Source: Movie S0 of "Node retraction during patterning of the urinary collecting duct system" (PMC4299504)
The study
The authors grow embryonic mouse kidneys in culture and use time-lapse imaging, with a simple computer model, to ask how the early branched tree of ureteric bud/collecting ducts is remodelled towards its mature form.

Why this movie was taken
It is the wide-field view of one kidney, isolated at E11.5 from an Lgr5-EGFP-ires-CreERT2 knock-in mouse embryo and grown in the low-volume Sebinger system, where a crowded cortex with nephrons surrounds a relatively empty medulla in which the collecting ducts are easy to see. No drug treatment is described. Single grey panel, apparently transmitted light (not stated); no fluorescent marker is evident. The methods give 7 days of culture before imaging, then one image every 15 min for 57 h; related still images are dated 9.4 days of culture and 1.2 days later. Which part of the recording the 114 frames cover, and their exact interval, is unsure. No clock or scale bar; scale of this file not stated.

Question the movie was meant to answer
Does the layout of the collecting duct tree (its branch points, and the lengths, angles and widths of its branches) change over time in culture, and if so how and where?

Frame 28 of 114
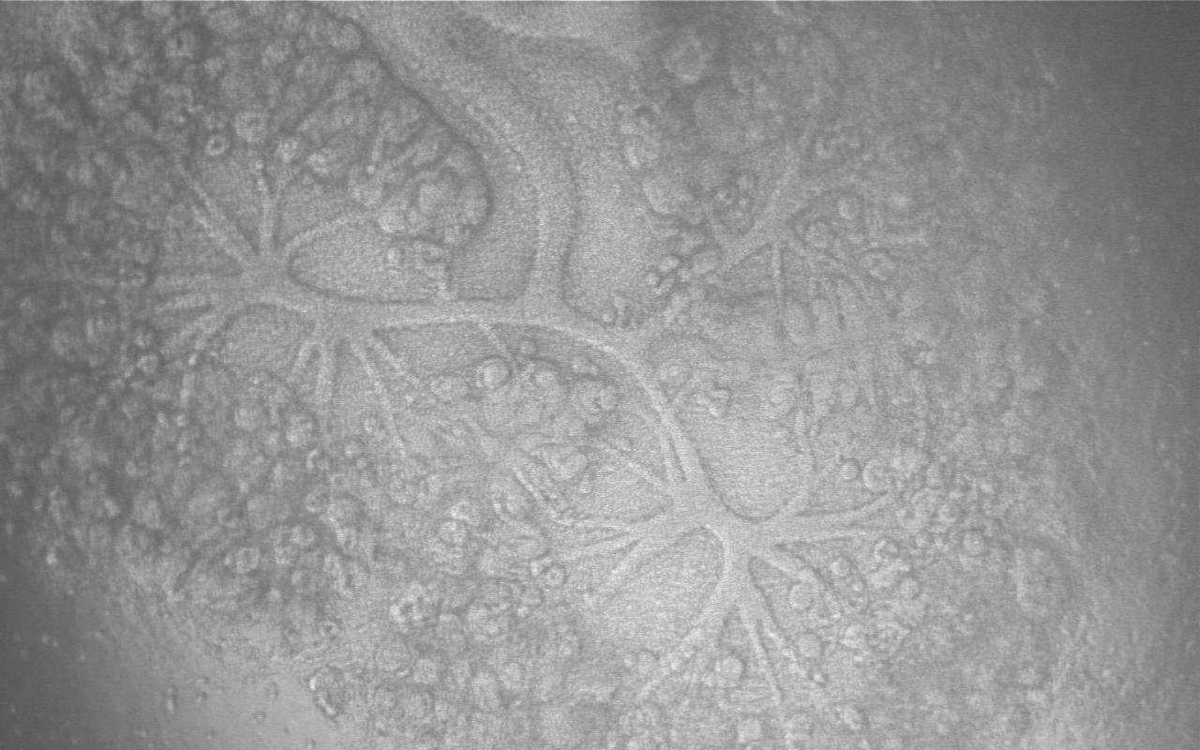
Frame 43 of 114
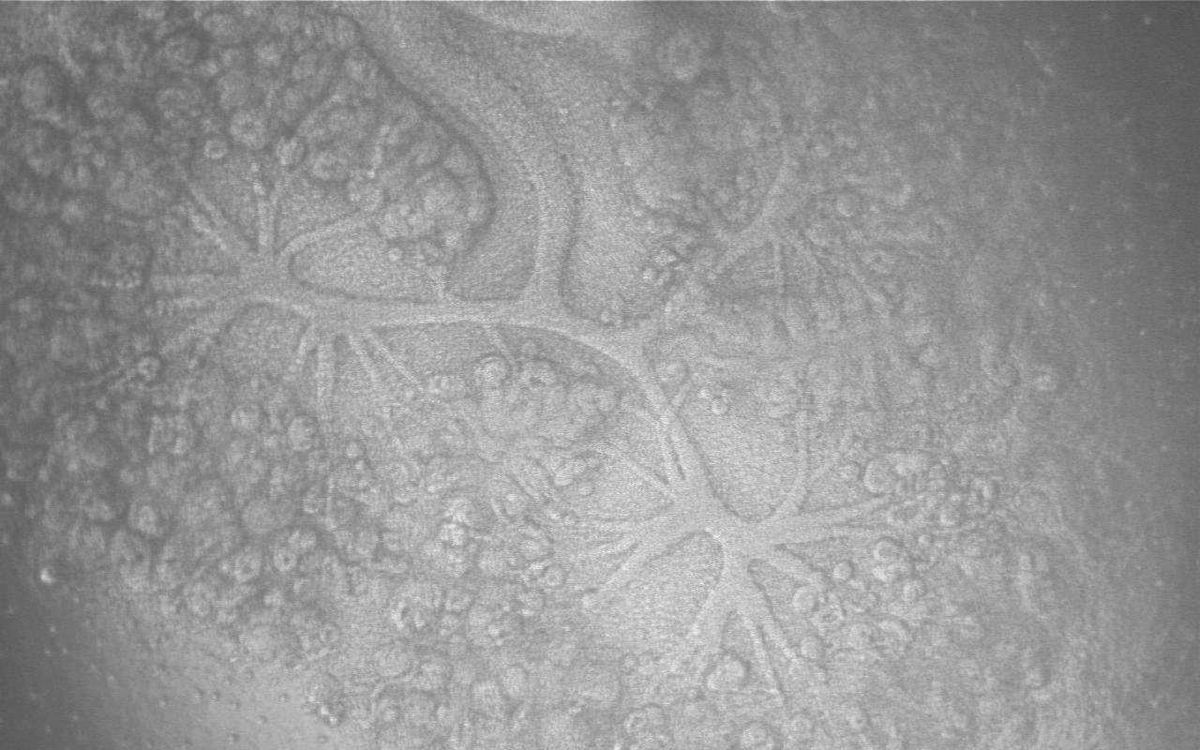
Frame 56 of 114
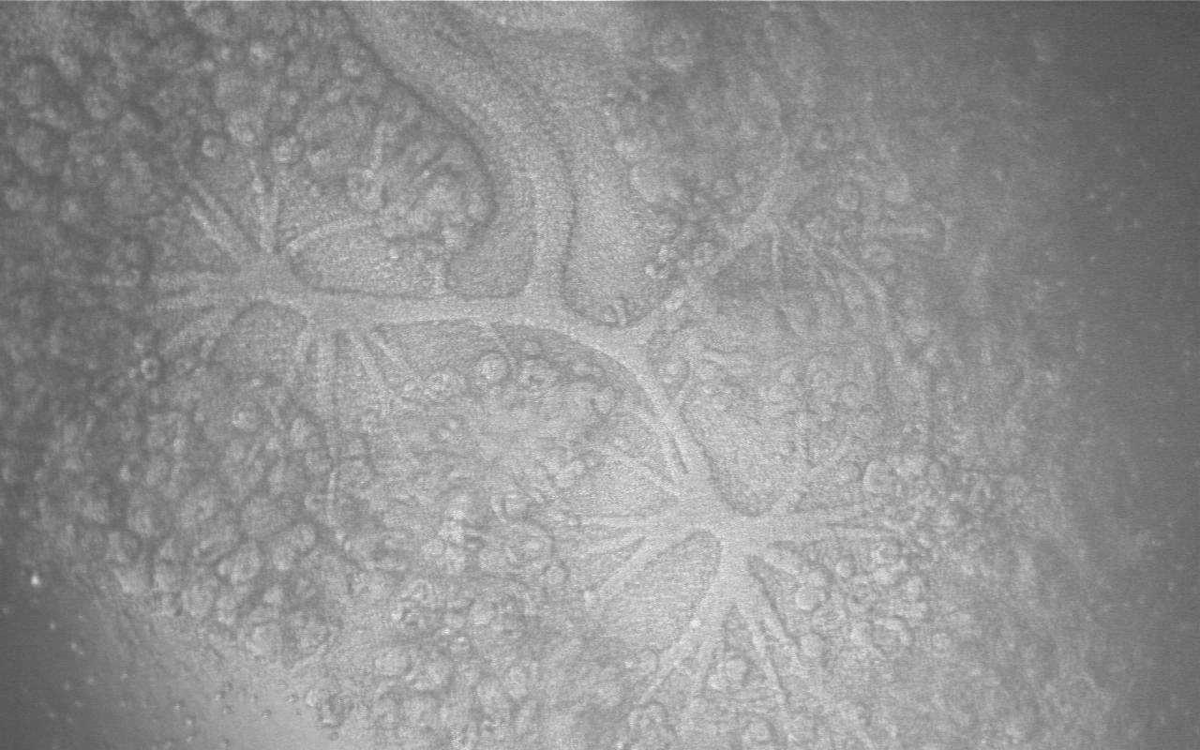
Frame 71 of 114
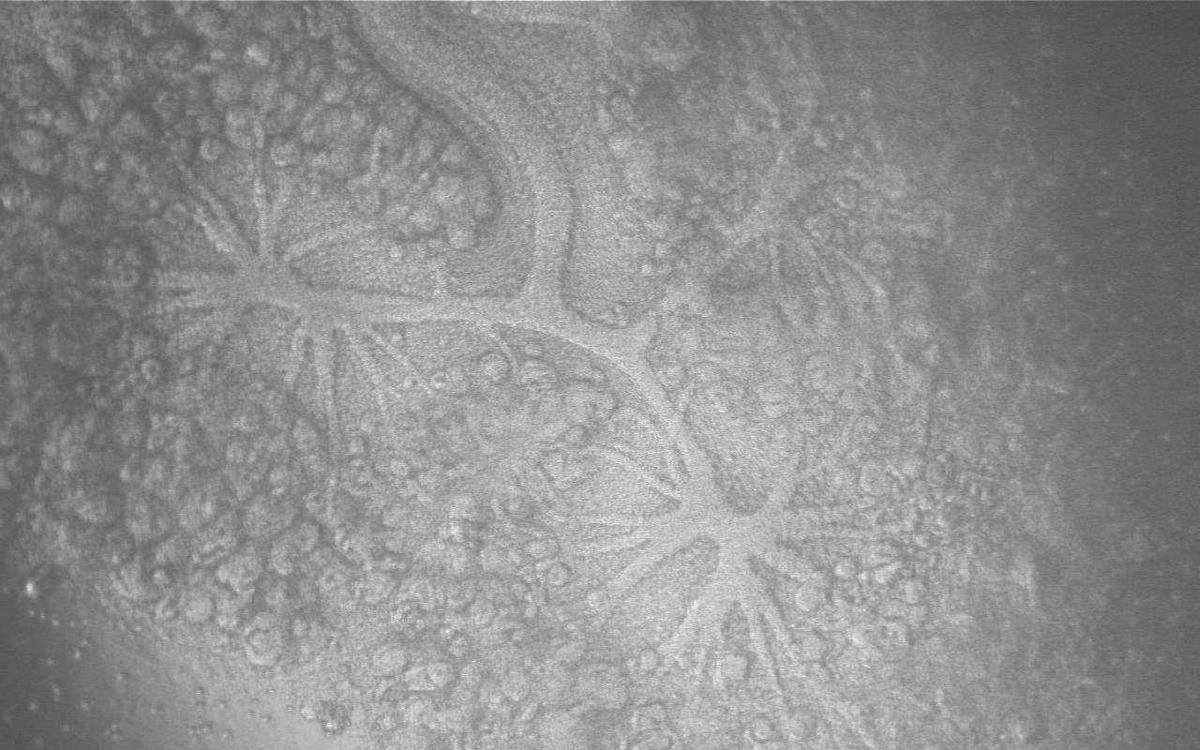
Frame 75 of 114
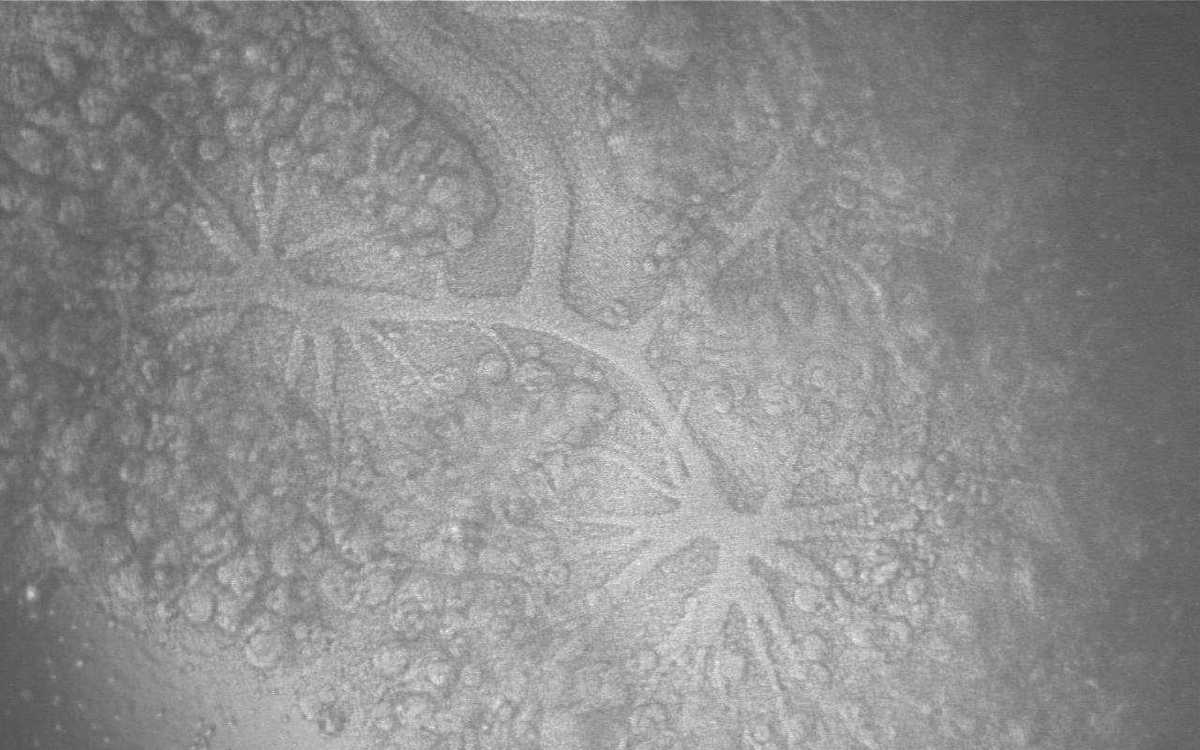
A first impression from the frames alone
Forks are drawn back into the lower hub, so ducts that shared a stem come to leave the hub almost directly. Seen: in frame 1 a distinct thick stem leaves the lower hub and divides well beyond it. By about frames 75-84 the hub and stem are much broader and several ducts spread from close to the hub. The change builds up over many frames while connections are kept. Known: tip bifurcation lays down two-way forks, yet mature collecting ducts converge on few points. Inference: branch points move toward the trunk, so daughter ducts lengthen at the expense of their shared stem, without new branching. This would convert an iterated two-way tree into a radiating one. The direction is consistent (toward the ureter), and it answers the movie's question. Widening alone could hide part of a stem, so fork position and width need separate measurement.

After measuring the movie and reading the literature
Some kidney duct forks move toward a widening hub
In a cultured embryonic mouse kidney the lower duct hub widens by about half, and 2 of 6 tracked fork corners, both on the same left stem, shift toward it while the fork of the thick stem ends where it began; the authors already reported both fork movement and widening.

The collecting ducts of a mature kidney fan out from a few meeting points, although the young tree is built by repeated two-way forking. The first reader saw forks being drawn into the lower hub of this cultured kidney. What decides that claim, following forks in three dimensions with labelled cells, cannot be done with this single projection. In two dimensions the claim holds for only part of the hub.

I followed six fork or gap corners with twelve tracker settings each and subtracted the motion of five nearby nephron bodies. Two of six, both on the same left stem, end 13-16 pixels (roughly 25-32 micrometres) nearer the hub, in all twelve settings. Because they lie close together they amount to one shortening stem. The fork of the thick lower stem ends where it began, after a small early hubward shift at the noise limit. The upper-left corner does not move, the slit beside the trunk duct recedes outward by about 10 pixels, and the right-hand pair is unresolved: by eye it moves in, but only 3 of 12 settings agree.

Widening is more general: it appears at all four places measured, by 1.3 to 1.6 fold. It is the likelier reason the thick lower stem looks shorter. It does not easily explain the left stem, where most of the fork shift comes before most of the widening. Changing focus, visible as a fall and recovery of contrast, may contribute.

In the left hub of the same kidney a single duct plainly divides nearer and nearer the hub. One other kidney, in conventional culture, carries the authors' own marked examples, which I viewed but did not measure. So the evidence I measured comes from one kidney.

The source paper was written to report this. It calls it node retraction, says that a Y becomes a V, that some nodes do not move and that basal ducts broaden. Figure 3 shows this very hub, with four nodes marked and width bars on three ducts. Its plotted lengths come from the left hub, and the supplement says Movie S0 itself was not measured. A later paper cites the idea.

What is left is small: at this one hub, fork travel and widening can be told apart, and they do not affect the same stems. Cause and mechanism, including tension, cell rearrangement or cells entering the hub, are untested here, and the authors allow that flat culture may play a part. Interest is therefore low.

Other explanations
1) Widening alone swallows the stems. For: hub and stems widen about 1.3-1.6 fold and the bay corner moves about 18 px into the left stem's side; this is the better account of the thick lower stem, whose fork ends in place, and of the trunk-side slit, whose inner end fills in. Against: it does not move the left gap itself toward the hub. About 20% as the full account, and the likely main account of the lower stem.
2) Focus shift or flattening exposes different ducts. For: contrast dips and recovers around frames 41-73, many edges kink near frames 50-65, and the small early hubward shift of the lower fork and right pair reverses or shrinks. Against: the left-stem shift is already 10 px by frame 55 and is kept. About 5% alone; cannot be excluded without depth.
3) Drift or local tissue motion. For: accounts for the lower fork. Against: left-stem residual of 13-16 px exceeds the 5 px scatter of the five bodies. About 3% for the left stem.
4) New ducts growing from the hub. Not seen by eye, but no frame-by-frame test was made. About 3%.

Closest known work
PMC4299504 (opened, read): nearest. Same movie, hub, fork movement, widening and reading. Left over: a fork-by-fork measurement of the lower hub, since its plotted lengths are from the left hub, and the separation of widening from fork travel there.
PMC6637448 (opened at passages): cites branch node retraction as the remodelling that makes the medullary tree radial; no fork tracking in those passages.
PMC6115188 (opened at passages): tip branch history to the pelvis at E15.5; those passages do not address fork movement.
PMC4760680 (not opened): cell movement at branching tips, a different stage and region.
Djonov et al. 2002, known only through the source paper: vessel nodes moved by pillars; the authors saw no pillars.

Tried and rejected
Repeated-frame test: none found. Whole-frame registration too coarse; nephron bodies used instead. Fixed-line kymographs at the left fork and right gap failed as the gaps drift off the line. Single-setting tracking was replaced by 12 settings with forward-backward checks; this weakened nothing at the left stem but showed an early, reversed shift of the lower fork. My earlier statement that the left gap had moved 12 px by frame 28 did not subtract tissue motion (about 6 px) and is withdrawn. Right-pair retraction is not claimed. A guessed left-hub control point was not used. sd6 served as the visible case, by kymograph rather than by the same tracker.

